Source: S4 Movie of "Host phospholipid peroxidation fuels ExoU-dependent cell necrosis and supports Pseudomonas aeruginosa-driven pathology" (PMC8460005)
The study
The authors infect macrophages and other cells, mice and human bronchial organoids with P. aeruginosa that does or does not make ExoU, a phospholipase injected into host cells, and test whether host lipid peroxidation plays a part in the cell death that follows.

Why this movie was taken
It is one of six matched movies (uninfected, ExoU-expressing or ExoU-deficient bacteria, each with or without ferrostatin-1). Here, immortalized mouse bone-marrow-derived macrophages lacking Nlrc4 (so that NLRC4 inflammasome death does not interfere) are infected with exoU-expressing P. aeruginosa (MOI 1) in the presence of 20 µM ferrostatin-1, an inhibitor of phospholipid peroxidation. Single panel: greyscale image of the cells with SYTOX green overlaid; the dye reports plasma membrane permeabilization and is used as a cell death readout. A time point counter is printed top left; one time point is 150 s, and 57 span about 140 min. The delay between infection and the first frame is not stated. No scale bar is visible.

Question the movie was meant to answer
With ferrostatin-1 present, do the infected macrophages become SYTOX green-positive over time, how many, and when?

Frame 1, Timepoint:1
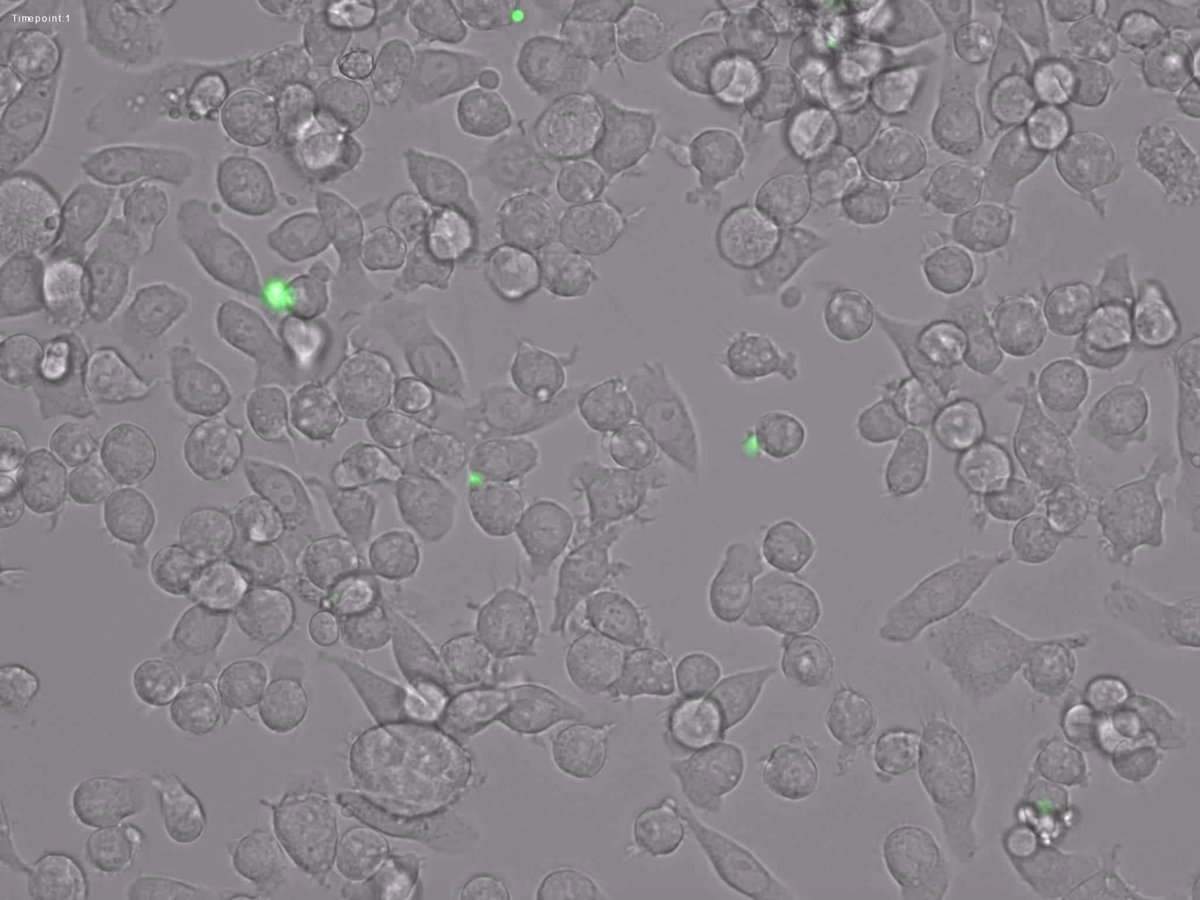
These are mouse macrophages in culture, phagocytes that crawl, probe and engulf bacteria, and each stays alive only while its plasma membrane keeps its ion gradients and contents in place. P. aeruginosa attacks that barrier from inside: its type III secretion needle injects ExoU, a phospholipase A2 known to be activated by host ubiquitin and to cleave membrane phospholipids. Macrophages normally also detect the needle apparatus and flagellin through NAIP–NLRC4 and die by pyroptosis; without Nlrc4, these cells lack that route, which leaves ExoU's effect easier to see. The experiment asks whether peroxidation of host phospholipids helps ExoU kill, since ferrostatin-1 traps the lipid radicals that spread it. SYTOX cannot cross an intact membrane and brightens on binding nucleic acid, so a labelled nucleus marks a permeabilized cell.

At this first time point nearly all the macrophages still exclude the dye. Many are spread or elongated with visible nuclei, others are rounded with fine protrusions, and a few are very large, possibly multinucleate. The few SYTOX signals are one bright body against a rounded cell and small specks beside cells or in a debris cluster, probably cells or fragments already dead. Individual bacteria cannot be made out, so how far infection has progressed is unknown.

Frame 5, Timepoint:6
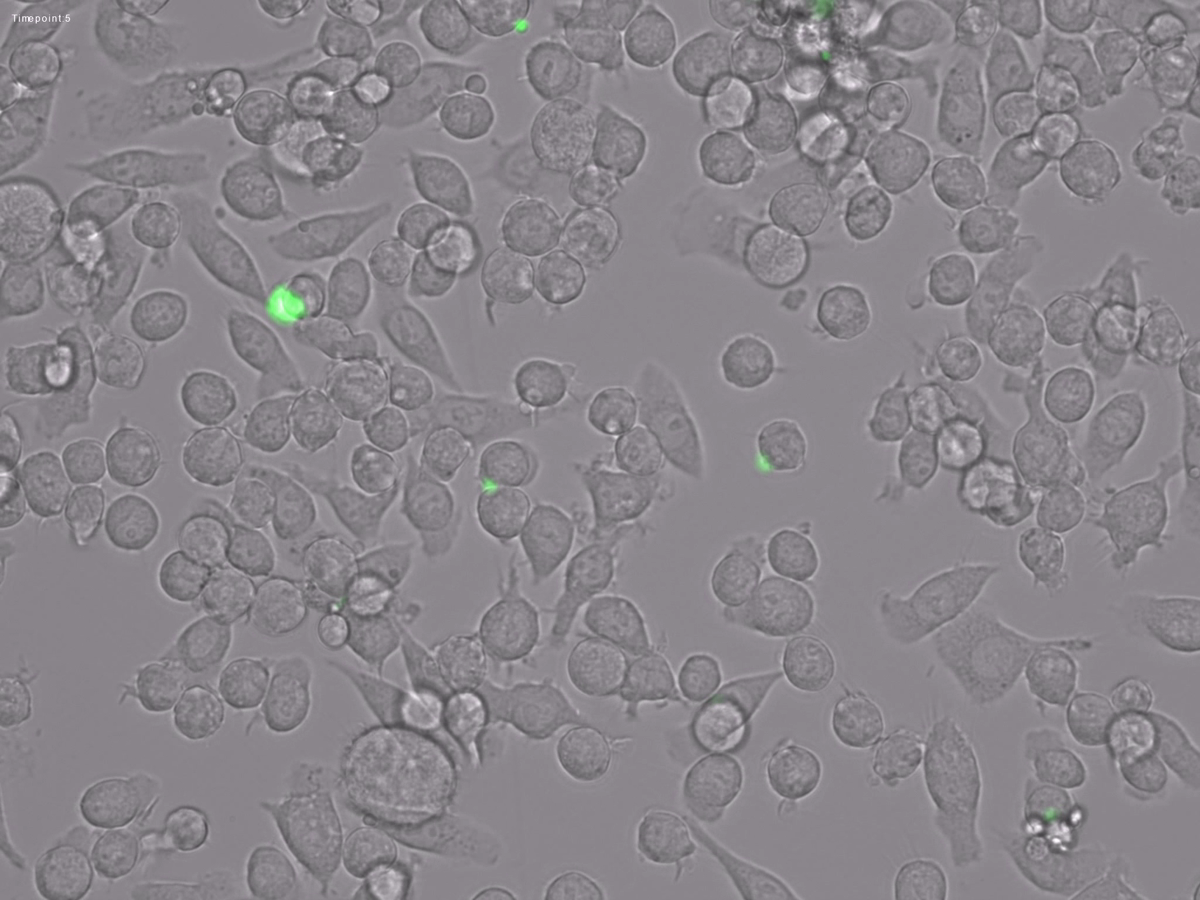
The macrophages are still keeping their membrane barrier and still driving their actin cytoskeleton. Over about 10 minutes (the printed counter reads 5), no previously unlabelled cell clearly gains a SYTOX-stained nucleus. Near the bright dead body, one ovoid macrophage stretches into a long spindle, while a bright, raised cell flattens against its neighbours. Others pull in their edges: an isolated cell with ragged protrusions becomes round and smooth. This traffic in both directions suggests ordinary spreading and retraction more than a collective collapse, although early toxin effects on individual cells can't be excluded.

The bright body enlarges and brightens somewhat, probably as more dye reaches nucleic acid in an already permeable corpse. The small specks stay at the edges of the same unstained macrophages as these shift, which fits adherent or partly engulfed debris. So either ExoU has not yet done enough damage, or ferrostatin-1 is delaying it; this interval alone cannot separate the two.

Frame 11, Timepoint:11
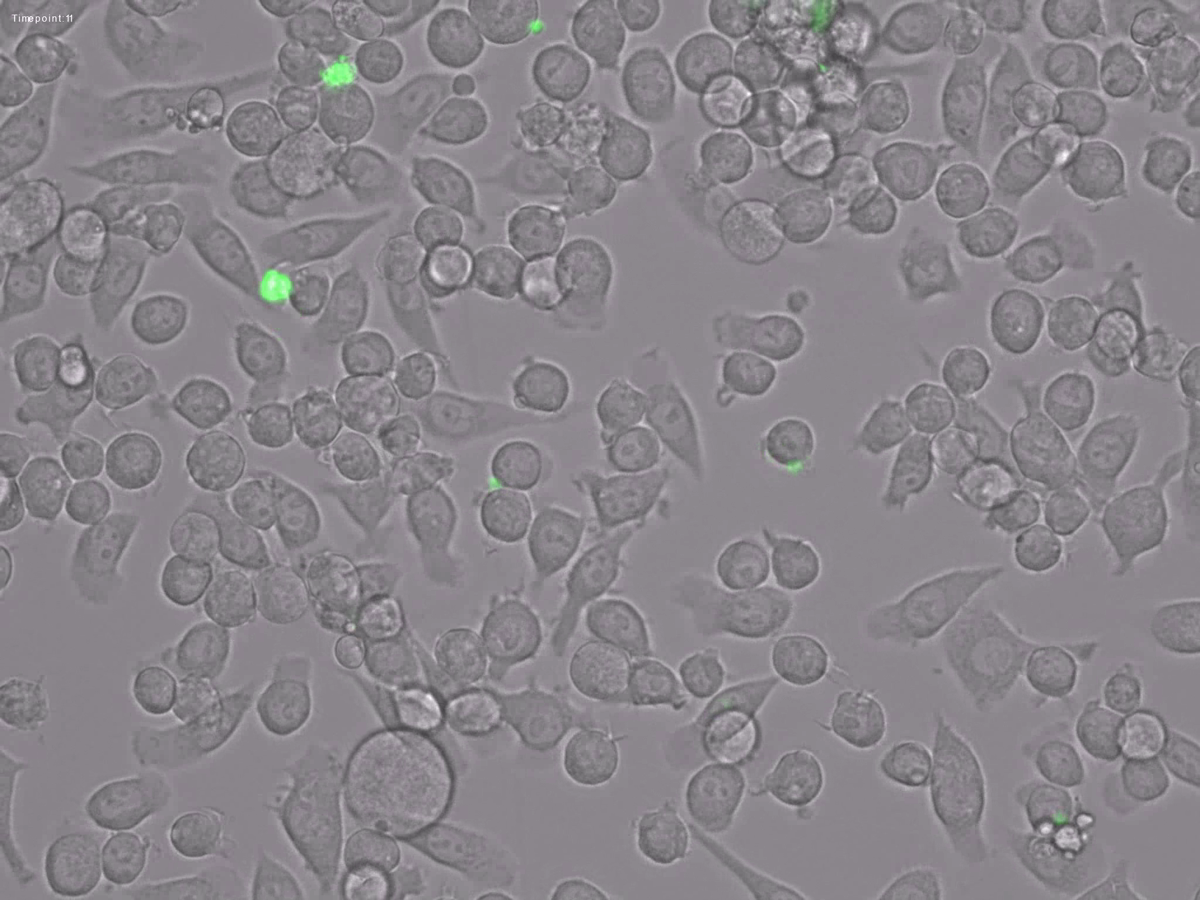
One small cell or cell remnant in the upper-left cluster has lost its membrane barrier over these 15 minutes (printed counter 5 to 11). It starts as a small, refractile, rounded body that excludes SYTOX, turns coarse and irregular at time point 6, admits a faint speck of dye at 7 and is bright by 8, as expected when dye suddenly reaches nucleic acid through a failed membrane. The signal then persists. Its small, ragged outline fits a collapsed nucleus or fragment, probably in a cell that was already dying. ExoU could be the cause, but a single event may be background death.

The remaining macrophages still exclude the dye and stay active. One isolated round cell elongates and crawls to a neighbour, another spreads a thin lamella, and one large granular cell gives way to two smaller, blebbed cells, possibly a division. An adherent speck shifts around its host cell's edge. Widespread lysis has not begun, though this movie alone cannot credit ferrostatin-1.

The older corpse swells, then becomes compact again beside a shape-changing macrophage, so its earlier enlargement was probably not simply progressive dye loading.

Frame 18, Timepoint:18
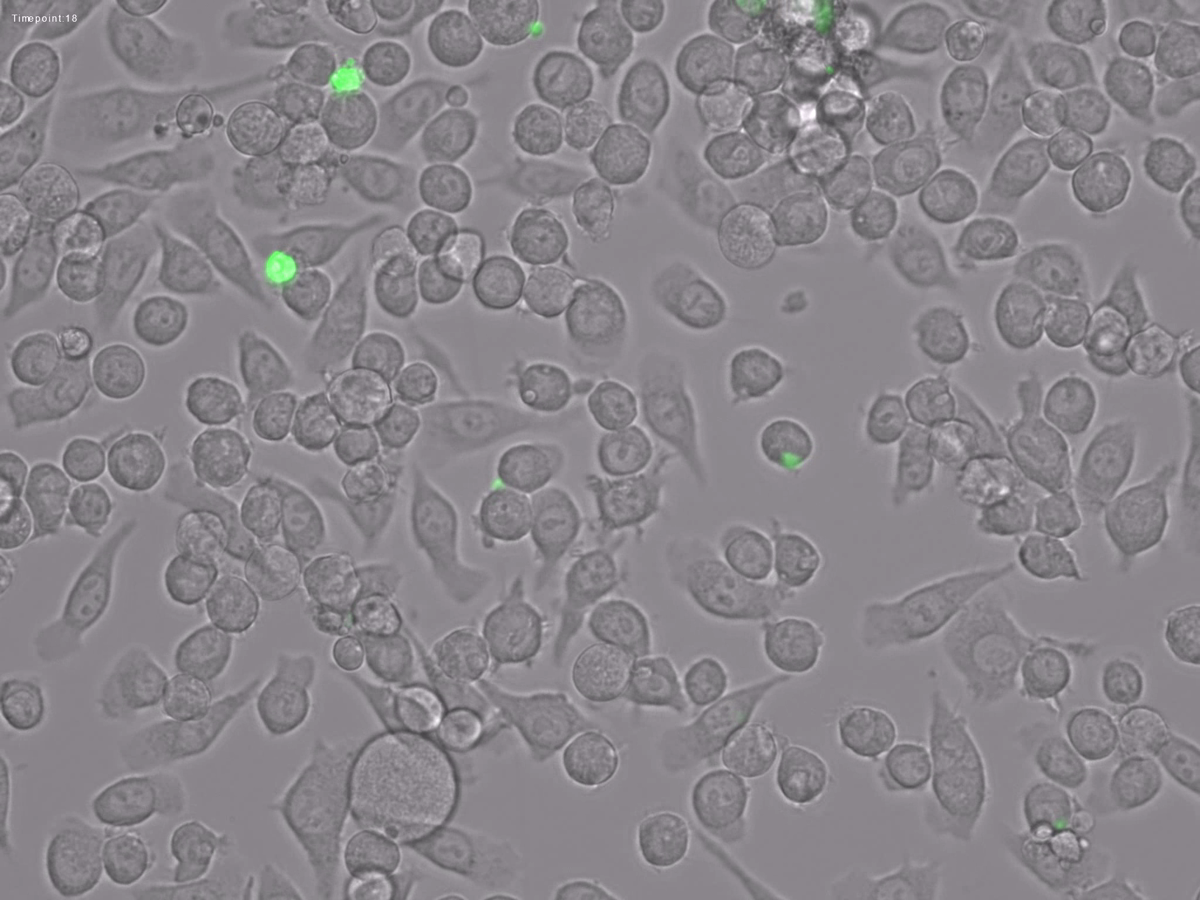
The macrophages still hold their barrier and are healthy enough to divide. Over about 17 minutes, the large, round granular cell below the upper-left SYTOX-stained body elongates, blebs and separates into two similar cells within a few time points, then stays as an adjoining pair. This fits cytokinesis, whose contractile ring and cortical tension often drive blebbing in other cells. The two blebbed cells noted earlier become rounder and smoother without taking up dye, which strengthens the division reading and argues against lysis. Division needs ATP and working actomyosin, so any ExoU damage has not yet disabled these cells, although we can't tell which are infected.

New dye entry is minimal. A faint signal in one cell of the crowded upper cluster strengthens, but that cell lies at the edge of the field and slides further into view, so it need not have just leaked; the small speck in the same cluster has been there since the start. The speck on the isolated macrophage travels around its edge and now overlaps its body, perhaps during engulfment; its host nucleus remains unstained. Delayed injury and ferrostatin-1 protection both remain possible.

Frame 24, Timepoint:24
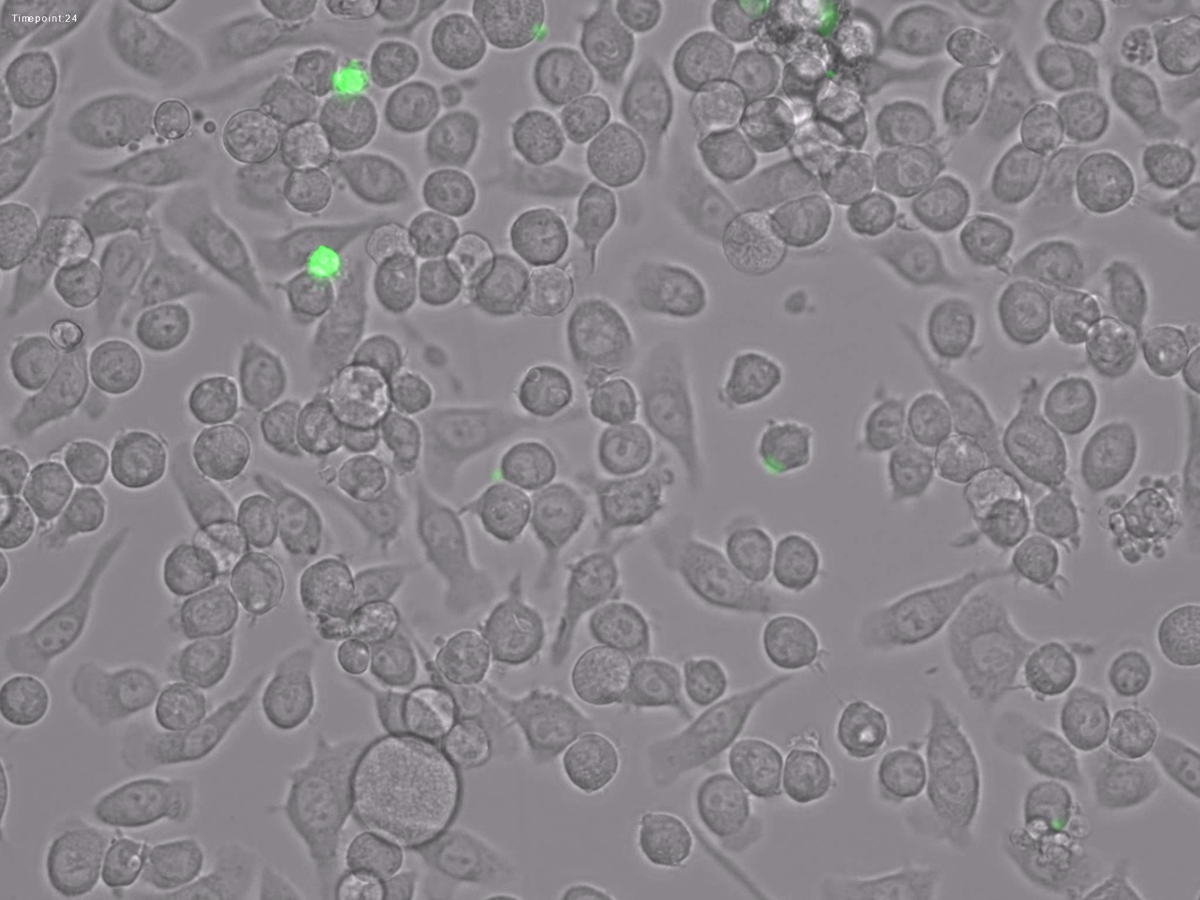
Two macrophages break up abruptly without admitting SYTOX, so the dye readout alone would miss this change. Beside the right-hand cluster, a spread cell is intact at time point 19 and a rounded rosette of blebs and small bodies at 20, within 150 s; near the upper right, a small, smooth, round cell turns coarse and lobed just as fast at time point 23. Such collapse fits apoptosis, in which caspase-activated ROCK1 and actomyosin typically drive blebbing while the membrane stays sealed. It also fits ExoU itself, which in infected HeLa cells causes rounding and then blebbing before the membrane leaks [PMC4111512]. It is more extensive than the smoothing blebs of the dividing cells. Neither caspase activity nor ExoU delivery is shown, and background turnover could be responsible; ferrostatin-1 would not be expected to block apoptosis directly.

Elsewhere the barrier holds, with no convincing new stained nucleus over about 15 minutes. The bright corpse shifts across its rounded neighbour, probably dragged by living cells. The speck on the isolated macrophage moves back to its edge, which weakens my suggestion of engulfment.

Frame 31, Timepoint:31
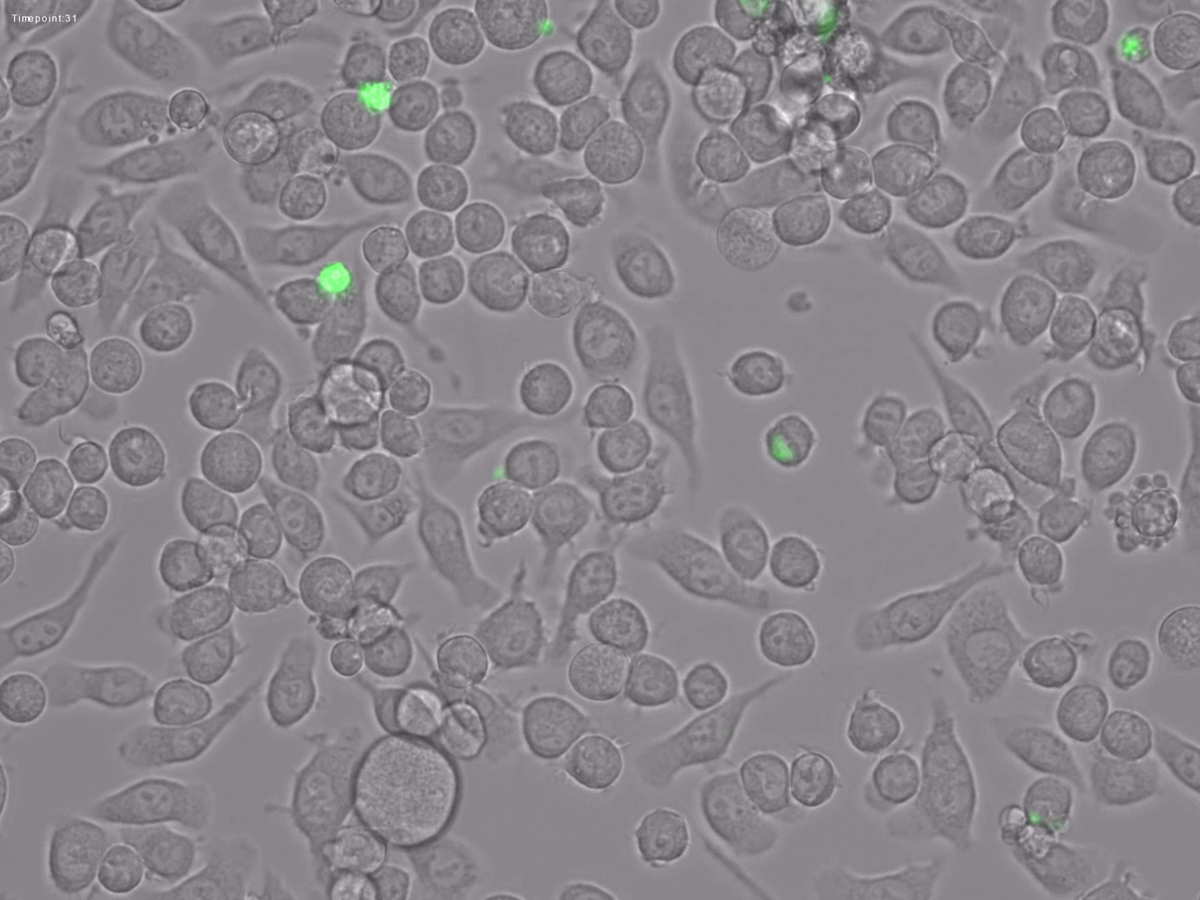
One of the two macrophages that were breaking up has now lost its membrane barrier. The small lobed cell near the upper right admits SYTOX at time point 25, two time points after it became lobed, first as faint spots and then as a brighter, patchy signal, as expected if dye reaches a condensed or fragmented nucleus. Apoptotic cells in culture often stay sealed for hours before secondary necrosis, so permeabilization after about 5 minutes weakens my simple apoptosis reading for this cell. ExoU cleaving its membrane phospholipids could have hastened leakage, but that is a guess.

The larger rosette by the right-hand cluster still excludes dye about 27 minutes after it formed. Its blebs now ring a compact, rounded central body, so fragmentation and leakage are separable steps here.

Nearly all the other macrophages keep their barrier and go on changing shape. The speck on the isolated macrophage again moves from its edge to overlap its body, leaving engulfment unresolved. Dye-positive death remains sporadic, but only the matched movies can credit ferrostatin-1.

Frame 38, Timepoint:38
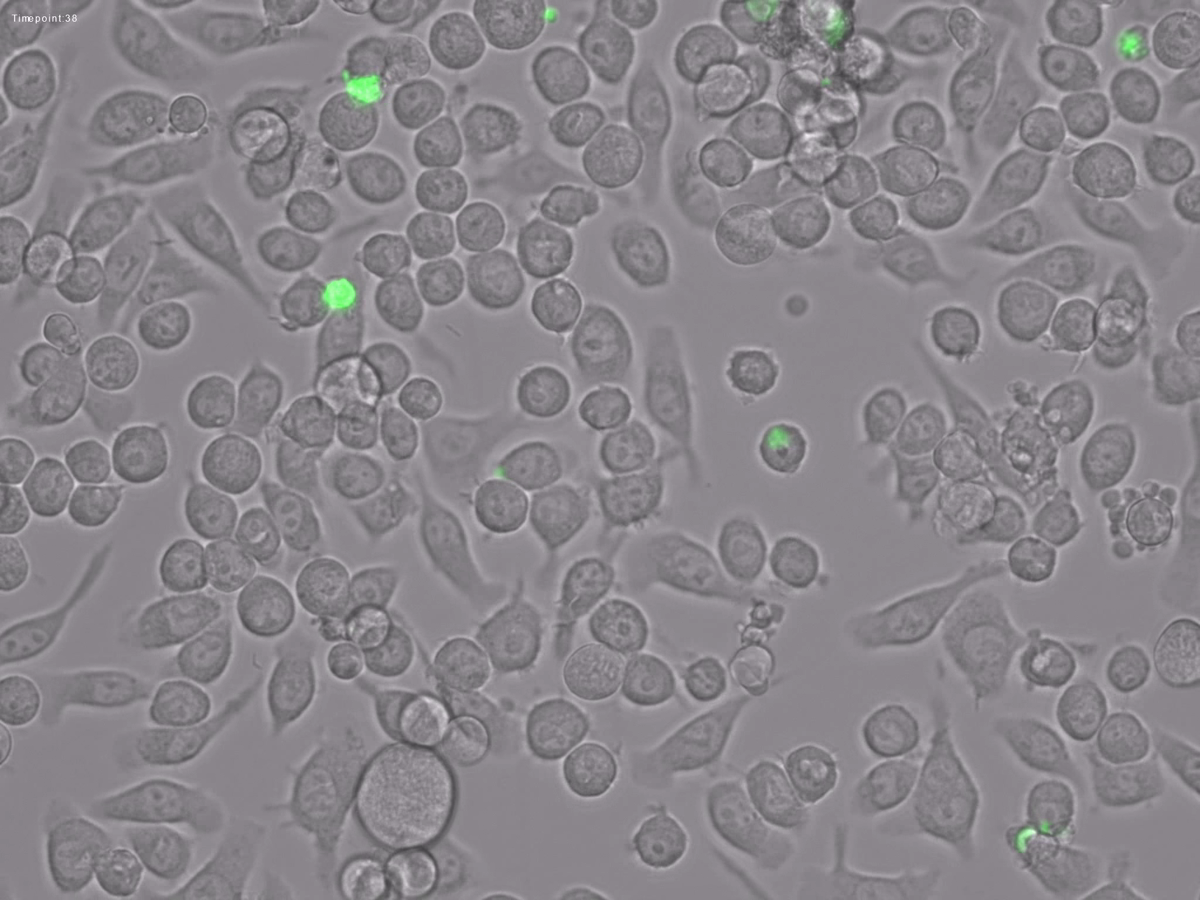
Two more macrophages break apart while still excluding SYTOX. The smooth ovoid cell bordering the right-hand cluster is whole until time point 36, then becomes coarse and vesicular, with small bodies budding at its edge, within one or two time points. A round cell below the centre blebs at time point 33, then gives way to a pale body with a string of fragments; these shift about as a loose unit, probably through drift or tugging by neighbours. The first rosette also remains unstained after roughly 45 minutes, its blebs now fewer and larger. Sealed fragmentation fits an apoptosis-like process better than rapid lysis. ExoU, other effectors or background turnover could be responsible.

Small bodies behave differently. In the lower-right debris cluster, a pale, smooth, dye-excluding body shrinks and turns refractile at time point 36, then admits SYTOX at 37 as a crescent that brightens quickly. It follows the same order as the quick-leaking small cell near the upper right, and is probably a small or already dying cell whose membrane has just failed. Most macrophages stay intact and motile about 90 minutes after the first frame. The isolated cell's speck moves again, leaving engulfment unsettled.

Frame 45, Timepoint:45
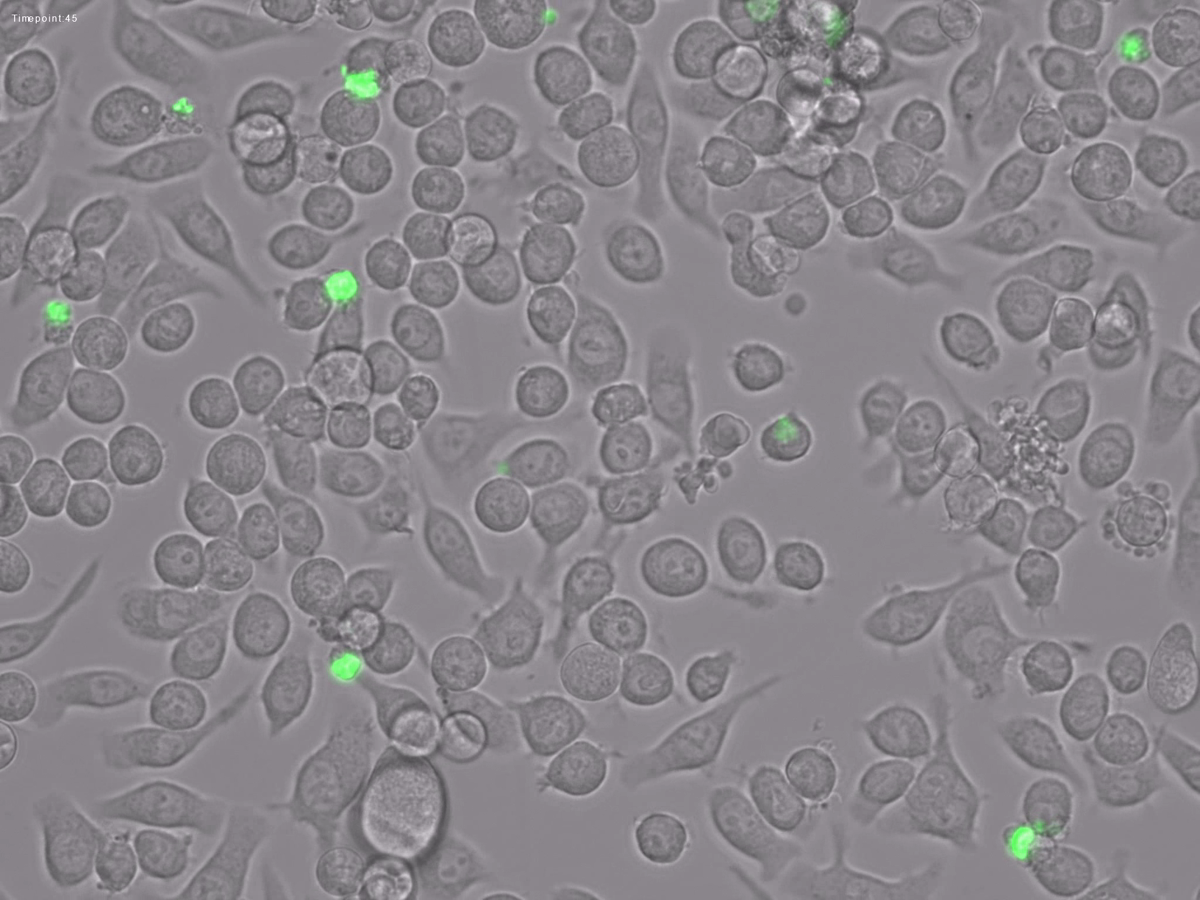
Three more macrophages lose their membrane barrier within about 10 minutes, at time points 40, 43 and 44, so dye-positive death has picked up, though it still involves only a few cells. All three are small, smooth, rounded and dye-excluding beforehand: one below the lower-left cluster, one at the left and one near the upper left. The first turns granular one time point before SYTOX enters; in the other two, granularity and the first dye patches appear together. The patches become one bright body in the lower cell. Patchy entry suggests a condensed or fragmented nucleus, perhaps in cells already dying. They join the small cell near the upper right and the body in the lower-right debris, whose crescent has grown more than twofold, as a class that collapses and leaks almost at once. ExoU can cleave phospholipids without peroxidation, so some lysis despite ferrostatin-1 is plausible, but this movie cannot show that ExoU is responsible.

The larger fragmenting cells stay unstained: the one at the right-hand cluster is now a heap of small bodies. Above the centre, a large granular cell blebs, then becomes two-lobed without dye, possibly dividing.

